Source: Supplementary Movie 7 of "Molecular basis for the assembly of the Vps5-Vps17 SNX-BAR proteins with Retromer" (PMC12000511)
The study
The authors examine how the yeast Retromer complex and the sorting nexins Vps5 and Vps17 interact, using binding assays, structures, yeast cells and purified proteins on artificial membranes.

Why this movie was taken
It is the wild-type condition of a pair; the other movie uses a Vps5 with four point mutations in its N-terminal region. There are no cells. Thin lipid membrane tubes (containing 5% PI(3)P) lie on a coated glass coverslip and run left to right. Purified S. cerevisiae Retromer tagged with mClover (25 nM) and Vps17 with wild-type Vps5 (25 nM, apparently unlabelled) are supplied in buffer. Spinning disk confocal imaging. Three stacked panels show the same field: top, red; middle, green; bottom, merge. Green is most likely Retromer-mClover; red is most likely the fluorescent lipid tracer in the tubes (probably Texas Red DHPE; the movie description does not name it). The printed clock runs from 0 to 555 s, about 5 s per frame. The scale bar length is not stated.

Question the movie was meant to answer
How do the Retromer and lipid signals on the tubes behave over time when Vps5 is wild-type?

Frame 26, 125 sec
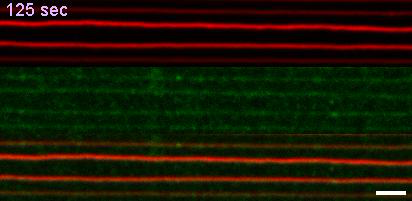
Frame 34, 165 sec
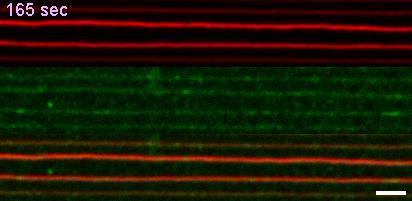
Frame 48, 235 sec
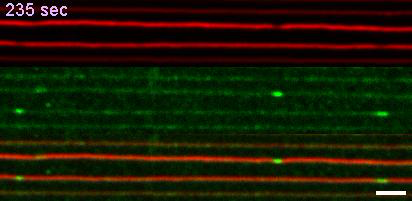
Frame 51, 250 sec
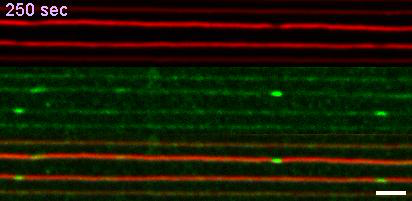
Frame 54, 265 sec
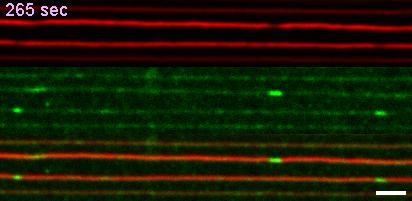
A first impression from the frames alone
Lipid dip may deepen before Retromer becomes dense. Seen: a moderate Retromer-mClover cluster at 190 s sits over a faint lipid dip. At 205 s the Retromer signal there is smaller and dimmer, yet the lipid dip looks deeper. By 220 s Retromer is very bright over a clear notch. For one interval the two signals go in opposite directions, so Retromer density does not simply set the lipid loss. Inference: unlabelled Vps5-Vps17 may tighten the tube first and Retromer may then fill in, making narrowing a trigger for dense Retromer capture rather than its result. Caveat: one coat, 5 s sampling, compressed video.

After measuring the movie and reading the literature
Coat and tube narrowing rise together, within noise
On these artificial membrane tubes the Retromer signal and the loss of lipid signal rise together at six of six coats as far as 5-second images can tell, and the one moment when they seemed to move in opposite directions is within the noise.

The first reader proposed that at one coat the tube narrows before Retromer becomes dense, because from 190 to 205 s Retromer looked weaker while the lipid dip looked deeper.

What could not be tested comes first. The sorting nexins are unlabelled, sampling is 5 s, and in the faint stage before the dense coat the two signals do not co-vary above noise at any shift. Order in that stage is open.

The setting is real. A dim Retromer cluster over a faint dip is visible at 180-210 s and becomes a bright coat over a clear notch at 215 s. The claimed opposition has the stated sign but is too small: the dip goes from 0.20 to 0.27 and Retromer from 46 to 40, about 1.6 and 0.9 standard deviations. Changes that large appear in 5 of 750 quiet-tube windows. Among 72 pre-coat windows at six coats they occur once, here, and the mirror image occurs once elsewhere. With another background method the integrated dip shrinks. Focus was steady.

The general claim also lacks support. At six of six coats the whole traces align best at zero lag, and lipid loss never reaches half-rise before Retromer. Planting a known one-frame lead shows that the six-coat average would have revealed a 5 s lead of the whole dip trace, though single coats mostly would not. Against my reading: the dip reaches quarter-rise first at two of six coats, differenced traces put the dip earlier at two of six, and dip per Retromer is higher before the dense step at four of six. In Movie 4, the one other testable movie, the dip precedes Retromer at half-rise in one of six sites. Mutant tubes carry shallow dips with weak Retromer, so narrowing by sorting nexins is possible, as the paper shows at 100 nM.

The paper reports co-recruitment into discrete segments with reciprocal tracer loss, read as constriction. The review file says the SNX-BAR and Retromer zones extend in parallel and attributes constriction to both. Supplementary Fig. 13A shows this movie at 0, 300 and 400 s only, and the model in Fig. 8 gives no order of narrowing. The nearest other opened paper, PMC13043683, gives coat radii but, in passages read, no onset order. The founding 2023 paper was not opened.

Verdict: a noise-level divergence at one coat. A joint rise of signals within 5 s is seen; cause and sub-5 s order are untested. Narrowing as a trigger is not supported and not excluded.

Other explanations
1. Unlabelled Vps5-Vps17 narrows first and triggers dense Retromer capture (first reader). FOR: SNX-BARs alone constrict at 100 nM; Movie 8 mutant tubes have shallow dips (minimum 0.79-0.90 of tube median) with weak Retromer; the early-dip measurements above. AGAINST: no half-rise lead in 6 of 6; whole-trace lead of 5 s excluded in the pool; only 25 nM sorting nexin; mutant dips still anti-correlate with green (-0.50, -0.54, -0.22). About 10%.
2. Retromer first, narrowing later. FOR: green half-rise 3-4 frames earlier at three of six coats, all on the lower tube. AGAINST: lag 0 at 6 of 6; dip continues to deepen after green peaks, which delays its half-rise. About 8%.
3. Focus or drift at 205 s. AGAINST: neighbouring tube width and quiet-tube green steady. About 2%.

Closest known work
Nearest opened: PMC12000511 (source, passages and figures): co-recruitment with reciprocal lipid loss in the same assay; no onset order.
PMC13043683 (passages opened): same assay; lipid loss under coats calibrated to radius, SNX-BARs alone scaffold, Retromer adds driving force; no onset order in the passages read.
Not opened: Gopaldass et al. 2023 EMBO J, the founding paper (not returned by two searches; one recalled id, unverified, not in the collection), so earlier kinetics cannot be ruled out. PMC8589976 (abstract only): two-state BAR reshaping as general precedent.
Left as new: nothing established; only the unreported absence of a resolvable lead at six coats in one movie.

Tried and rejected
- Five ROI widths and two background methods at this coat: no divergence beyond noise.
- Differenced-trace lags: 0 at 4 of 6, dip earlier at 2 of 6 (-8, at the search limit, and -4 frames); reported as against.
- Planted-lead control: works for the integrated statistic pooled over six coats; biased for the peak statistic; weak at single coats.
- Precursor-only correlations: no order resolved.
- Movie 4 timing: Retromer vs SNX-BAR correlation lag 0 at 6 of 6, but threshold times differ by up to 40 s at single sites; dip vs Retromer lag 0 at 4, -10 s at 1, +10 s at 1.
- Mutant dips without Retromer: shallow dips exist, still linked to green.
- Side observation, not scored: 3 of 6 coats gain 54-62 grey levels in one 5 s step (43-44, 54-55, 44-45), with dip rises of 0.24, 0.12 and 0.10; the other three rise over several frames.

